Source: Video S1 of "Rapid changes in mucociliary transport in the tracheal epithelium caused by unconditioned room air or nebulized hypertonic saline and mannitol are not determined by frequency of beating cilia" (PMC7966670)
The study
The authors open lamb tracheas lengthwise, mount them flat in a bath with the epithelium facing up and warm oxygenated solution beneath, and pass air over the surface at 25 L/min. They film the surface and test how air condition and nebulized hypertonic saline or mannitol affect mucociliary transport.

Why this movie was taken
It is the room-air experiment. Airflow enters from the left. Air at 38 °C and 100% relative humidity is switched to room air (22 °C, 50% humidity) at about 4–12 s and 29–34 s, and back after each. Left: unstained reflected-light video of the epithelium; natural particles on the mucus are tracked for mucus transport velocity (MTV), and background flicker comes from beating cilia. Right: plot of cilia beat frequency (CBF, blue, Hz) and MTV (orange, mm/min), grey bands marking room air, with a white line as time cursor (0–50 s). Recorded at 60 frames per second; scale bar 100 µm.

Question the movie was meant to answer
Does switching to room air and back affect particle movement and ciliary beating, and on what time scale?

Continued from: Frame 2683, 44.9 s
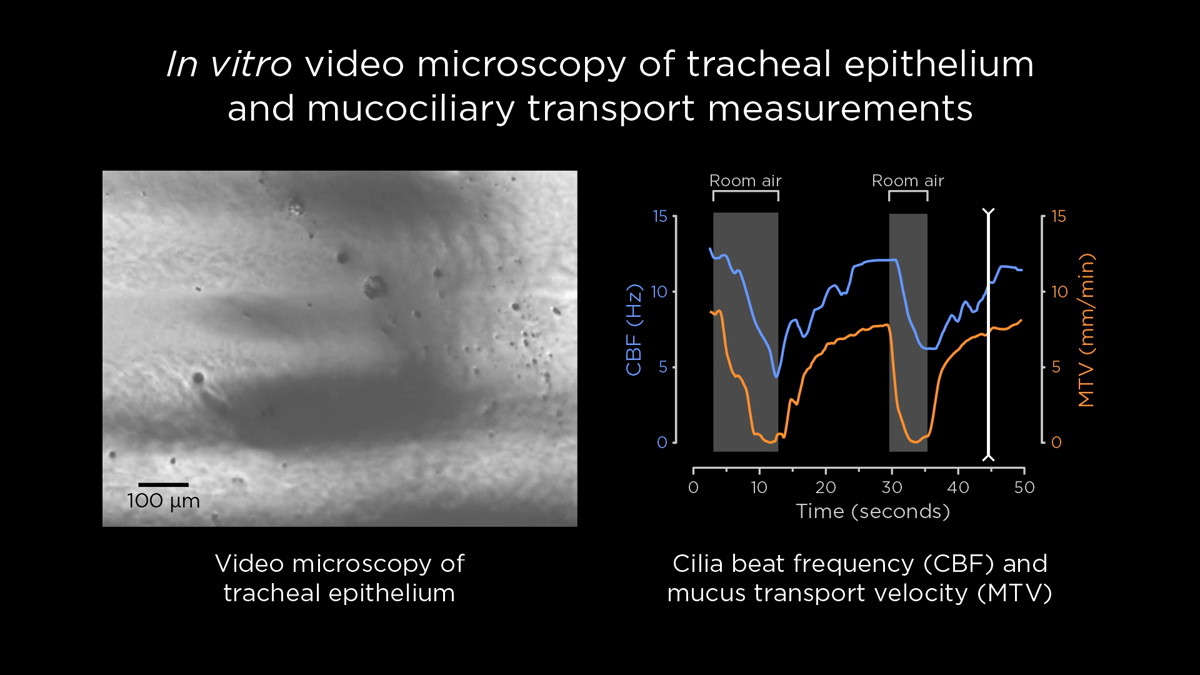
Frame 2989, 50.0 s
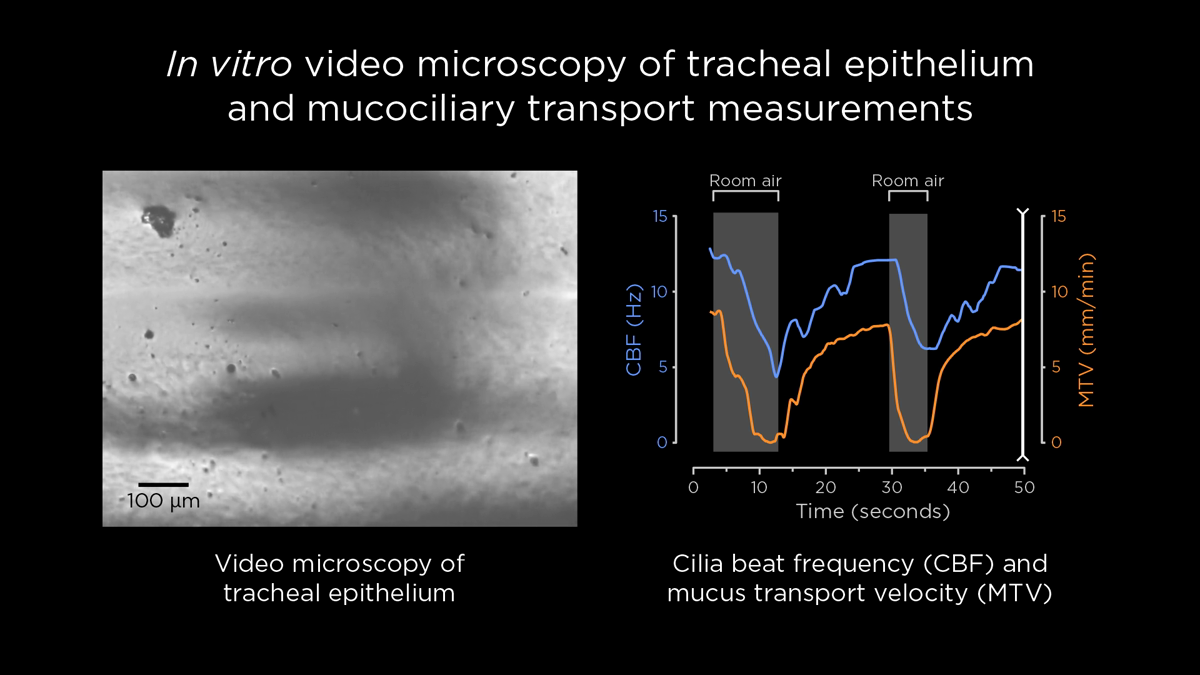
The ciliated epithelium has restored nearly normal clearance about 15 s after warm, humid air returned. CBF climbs to about 11.6 Hz by 46.5 s, then levels off near 11.4, probably as dynein finishes rewarming. The particles travel upstream at a steady 110-113 µm/s (6.7 mm/min). In the last second they move only slightly faster, near 115-118 µm/s (7 mm/min), about 90% of the baseline pace and still below the plotted 8.1.

Advance per beat stays close to 10 µm, as at baseline, so coupling is essentially normal and the small remaining deficit is mainly in beat rate. The slight late gain without more beats could reflect final rehydration or fuller strokes, but it is near the measurement error.

The sheet keeps its heading and spacing. Across both exposures, mucus stalled within seconds, restarted 1-3 s after humid air returned and largely recovered within 10-15 s, so brief room air impaired clearance reversibly. Cooling and drying were changed together, so their contributions cannot be separated here.

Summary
Multiciliated cells of the lamb trachea use dynein-driven cilia to push a thin mucus sheet over stationary tissue. At baseline (0-4 s), they beat at 12-13 Hz and carried particles of all sizes upstream against the airflow at about 7.7 mm/min, some 10 µm per beat. Room air slowed the mucus from about 5 s and halted it at 9 s, with cilia still plotted above 8 Hz; CBF bottomed near 4.4 Hz at 12.6 s. Humid air reached the surface at about 13.3 s, the sheet restarted at 15.9-16.2 s and regained near-baseline advance per beat by 20-24 s. The second exposure stalled it by about 31.6 s, with CBF still near 10 Hz. Transport resumed at 36.5-36.8 s and reached about 90% of baseline by 50 s, with CBF at 11.4 Hz. Cooling probably slows dynein, while drying probably weakens cilia-mucus coupling; reduced stroke amplitude could also contribute.

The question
Yes: in this preparation, room air reversibly affects both functions within seconds. Particles stop 2-6 s after the plotted switch, or 1-4 s after the surface visibly responds. They restart 1-3 s after humid air returns and largely recover within 10-15 s. The particles show this directly: moving at 0.0-1.9 s, still at 10.6-13.4 s, moving at 17.8-24.1 s, still again at 34.2 s and moving at 37.6-50.0 s. The exact beat rates, down to 4.4 and 6.2 Hz, rest on the plot. Flicker in many patches supports slower, continuing beating, near 6 Hz in both stalls, so the 4.4 Hz dip may be local. The answer is clear for transport and partial for beating. Plotted MTV leads the particles by about 1 s, more at the first restart, and often reads higher, so exact lags are uncertain. One tissue is shown, and temperature and humidity change together.

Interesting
1. Similar beat rates accompany very different transport: near 10 Hz the sheet halts at 31.6 s, yet moves at about 6 mm/min during recovery. Coupling or stroke amplitude must therefore change. I am fairly confident of the mismatch, less of its cause. Test cool humid against warm dry air, measuring periciliary depth and stroke amplitude by micro-optical coherence tomography and high-speed imaging.

2. The sheet stalls and restarts almost as one body: upper clumps restart about 0.3 s before lower ones, and spacing changes by only a few percent. An elastic mucin network may pool many cells' work, but also spread a local stall. Its heading also turns from about 3° to 12-16° in the upper field. I am confident of the coherence, moderately of the mechanism. Loosen mucin disulfide bonds with a reducing agent, or dry a small patch, and map bead velocities.

3. Ripples about 15 µm apart are fixed to the tissue, frozen during both stalls and reappearing at the same places after the mucus has been replaced. They are therefore unlikely to be travelling metachronal waves, and probably are epithelial relief seen through thinned liquid. In the companion saline movie, similar fixed relief fades as hypertonic saline is added. I am confident that they are fixed, moderately of the liquid explanation; focus could contribute. Measure liquid depth while imaging, and test whether cilia under the ripples still beat.

